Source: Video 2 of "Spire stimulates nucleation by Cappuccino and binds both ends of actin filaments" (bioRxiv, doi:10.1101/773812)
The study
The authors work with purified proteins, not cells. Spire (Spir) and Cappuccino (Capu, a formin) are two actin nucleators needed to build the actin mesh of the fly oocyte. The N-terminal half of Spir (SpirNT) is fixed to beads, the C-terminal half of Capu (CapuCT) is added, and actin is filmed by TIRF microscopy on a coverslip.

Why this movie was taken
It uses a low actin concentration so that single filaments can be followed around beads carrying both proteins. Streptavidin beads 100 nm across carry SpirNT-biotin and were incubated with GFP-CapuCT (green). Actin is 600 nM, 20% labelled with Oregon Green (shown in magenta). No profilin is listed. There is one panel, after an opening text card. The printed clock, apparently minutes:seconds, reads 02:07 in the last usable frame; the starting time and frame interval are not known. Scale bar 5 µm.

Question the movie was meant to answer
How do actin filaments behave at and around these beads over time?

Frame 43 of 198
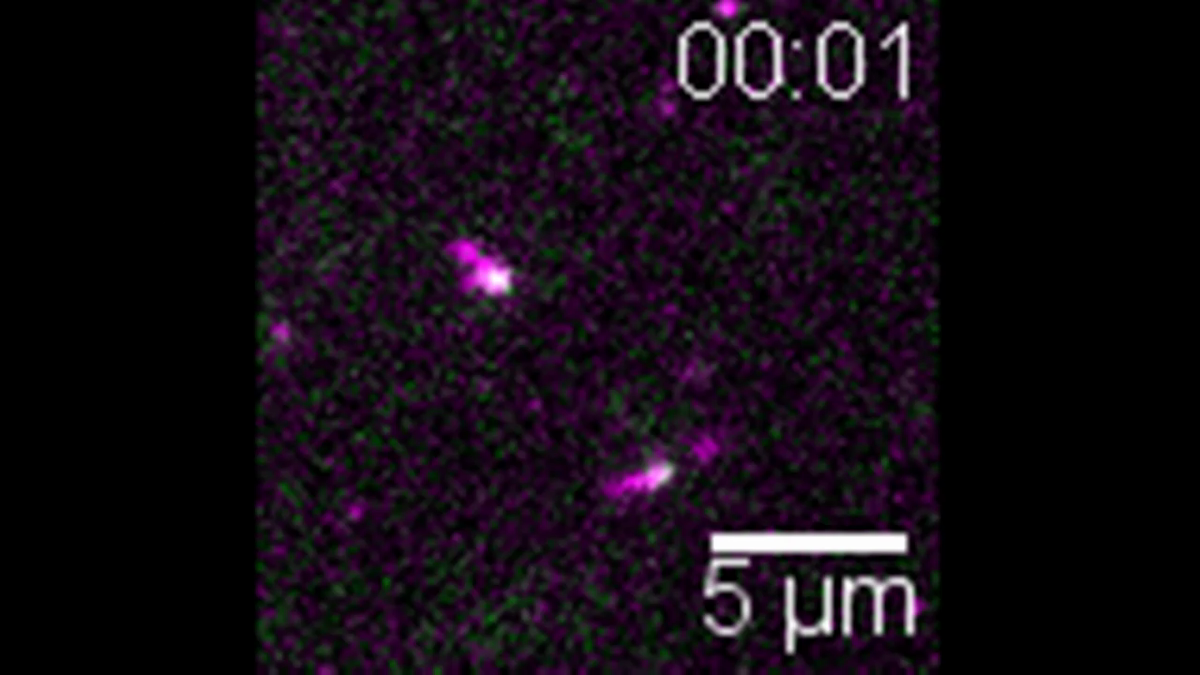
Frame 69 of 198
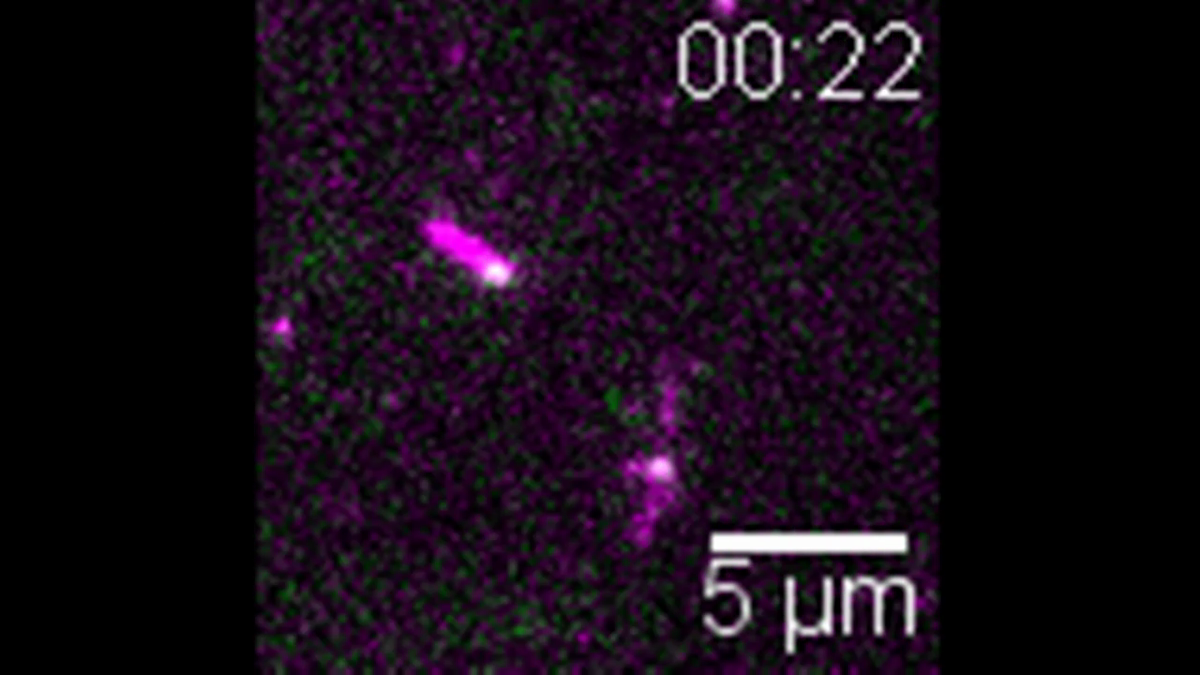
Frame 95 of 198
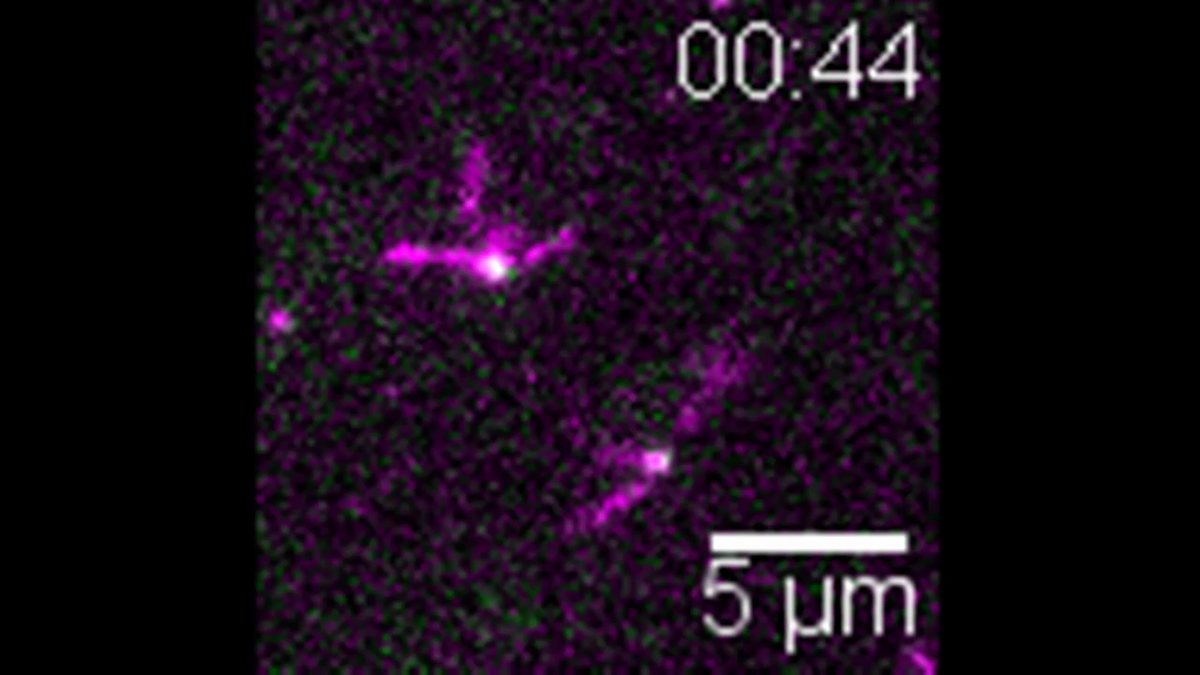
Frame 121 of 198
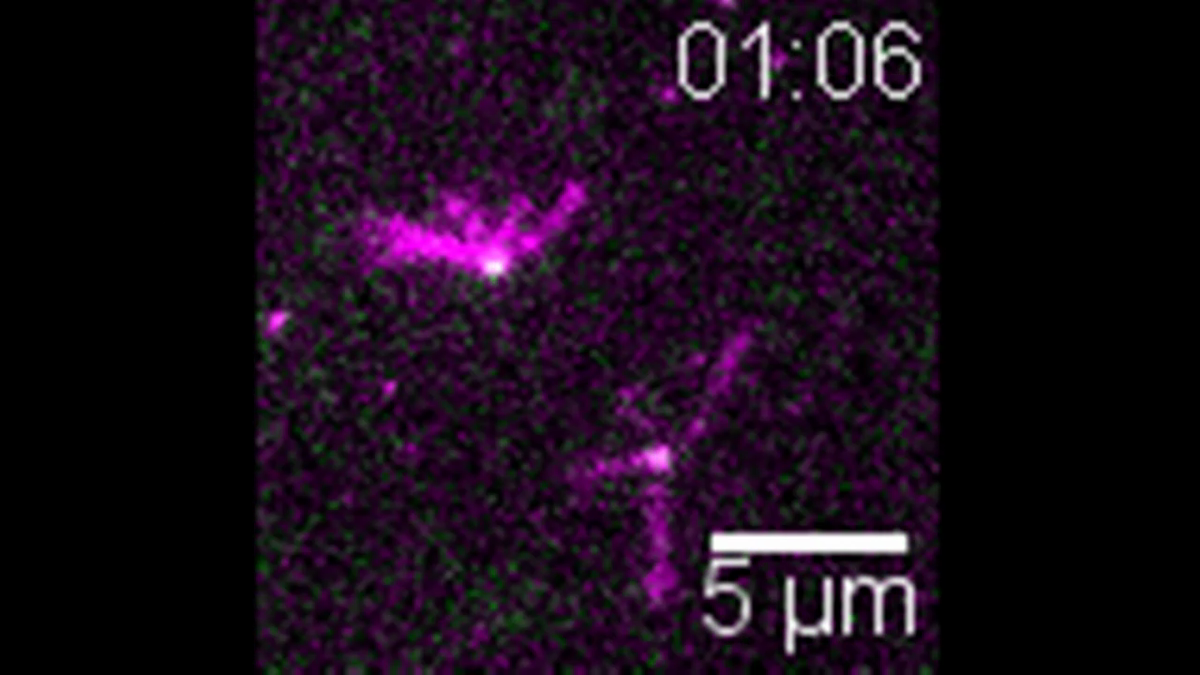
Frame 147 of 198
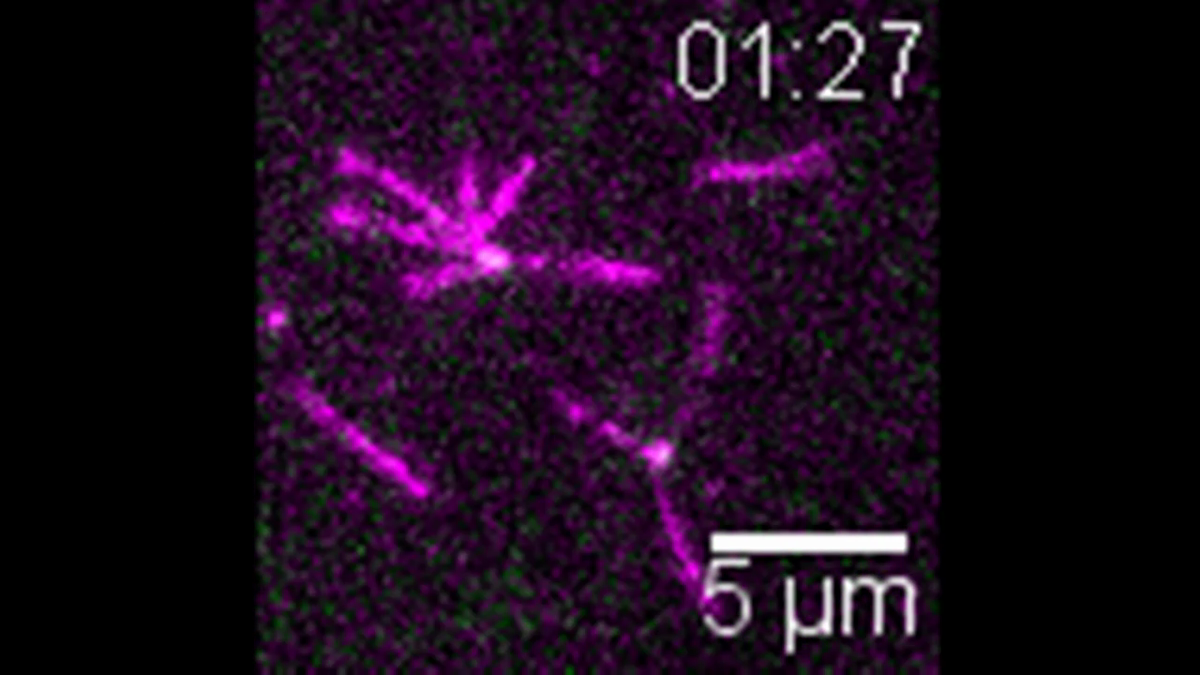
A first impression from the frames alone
The 'free' rod beside the upper bead may be held at one end by a small stationary actin speck. Frames: a faint actin speck sits here from 00:01 to about 01:06 without a visible arm, and drifts with the bead as if fixed to the glass. It is seen again at 01:32 beside a separate rod of about 3 µm. From 01:34 to 02:07 a rod of about 3 µm is repeatedly present with its upper end at nearly the same place while its lower end swings (01:35, 01:39, 01:42, 01:47, 01:50, 01:54, 01:57, 02:05, 02:07). At 01:45 the apparent 6 µm upper-bead arm ends at this point, as expected if the arm lined up with the rod. Inference: the speck probably captured a preformed filament near 01:32 to 01:34 and held it for over 30 s. This would revise my notes, which called the rod free, and would show capture rather than nucleation. The speck shows no clear CapuCT, so it could be a bead with SpirNT alone, a bead with very little CapuCT, or a sticky actin aggregate. The clock hides the area just beside it.

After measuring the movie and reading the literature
A fixed actin speck catches a passing filament
In one event, a tiny actin-positive spot fixed to the glass holds one end of an actin filament from its sudden arrival to the end of the movie, 33 seconds later, while the rest swings and does not measurably lengthen; the same paper already reports such capture by Spire-coated beads.

Three tests that would settle the cause cannot be made from this movie: nothing marks filament polarity, nothing marks the beads other than green Cappuccino, and the filament is never released. What follows concerns 1 event at 1 spot; at least five other faint spots were not scored.

In this assay, Spire fragments on tiny beads hold filaments that grow outward. The first reader suspected that a rod near the upper bead, thought free, was pinned by one end to a faint spot. The pixels support this. After drift correction the spot exceeds the control median in all 56 distinct images before the event, with about 0.1 µm scatter, 6.3 µm from the bead. It shows no arm in that time. At 01:32 a rod of about 3.3 µm lies beside it; one image later a rod ends on it. A single rod then ends there in 21 of 21 images, against 0 of 56 before and at most 6 of 21 at 1500 random points. The spot was chosen after the fact, and in 5 of the 21 images the rod dims for 0.5-0.9 µm next to it. The rod swings through over 100°. The 6 µm arm at 01:45 is a bead arm in line with the rod.

A full-length rod appearing within one interval is capture, not nucleation. In 11 uncrossed images it does not measurably lengthen (slope 0 to 0.006 µm/s), whereas bead arms, measured earlier in the movie, grew 0.033-0.044 µm/s in 3 of 4 sectors; the fourth trace failed. Arrest suggests that the fast-growing barbed end is held and capped, but that is inference. Brightness patterns along the rod did not settle whether it is one rod throughout: 3 of 11 images matched better reversed.

The spot's nature is open. Green is barely above background. A bead with Spire and little Cappuccino fits; a sticky actin aggregate is not excluded.

The paper already contains the biology. It says capture of free filaments was often observed, shows with two-colour filaments that barbed ends are caught and stop growing, and shows that Spir-KIND beads bind neither end. Video 9 marks capture between beads. Video 3 holds a likely related event, but of a bead-held arm on a greener spot. The Video 2 legend speaks only of retention, and no figure viewed (2, 3, 4, S1) shows this event.

So the correction stands, the rod is not free, but the gain is small: one unmarked example of a reported effect, here without profilin.

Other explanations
(1) Nucleation at the speck: 0/56 images show an arm, then about 3.3 µm appears in one interval; growth at arm rates would need about 75-100 s. About 2%.
(2) Different rods in turn, or chance: 21/21 against at most 6/21 at random points argues against. The test of rod identity does not settle it: interior brightness profiles correlate at 0.33-0.87 in 10 of 11 images and -0.03 in the other, and 3 of 11 (189, 191, 193) match better when reversed. About 4%.
(3) Non-specific sticking to an actin aggregate or surface defect: fits a dim, nearly green-free spot, and is not excluded. Against it, weakly: only the end is held and growth stops; Spir-KIND beads do not bind filaments (Fig. S1F), though that speaks to beads, not aggregates. About 25%.
(4) Pointed end held, barbed end stalled or slow: about 10%. At the paper's free rate of 7 subunits/s (about 0.02 µm/s; Fig. 4A, a check, with profilin) about 0.6 µm of growth would be expected; at most 0.2 µm is allowed by the fit.
(5) Drift, clock or splice artefact: the speck follows the bead drift while the clock does not; no splice seen in the frame differences.

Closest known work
Nearest: the source preprint 10.1101/773812 (opened). Same assay and same phenomenon, with two-colour polarity proof. Left as new: only this one unmarked instance, without profilin, at an unidentified speck. PMC3934834 (opened in passages): Nt-Spire in solution caps barbed ends and alternates with Fmn2; filaments there grow from anchored seeds, and no capture by Spire on a bead appeared in the passages read. PMC3934830 (commentary, seen in search only, not opened).

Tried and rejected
A polar-ring length measure of the held rod failed (saturated at 6.64 µm by bead arms), replaced by path tracing and component lengths. Brightness near against far from the speck was too uneven to give polarity: the far half was brighter in 6 of 8 images only. The fiducial-profile identity test was inconclusive. Video 3 tracking drifted to its window edge and lost the bead in several images; its counts (ray occupied 0/34 before, 27/37 after) are only indicative, and the montage is the main evidence. Checks failed technically. Other specks in Video 2, including one near x 390, y 380 that may touch filaments late on, were not scored. Release could not be tested because the movie ends with the rod held.

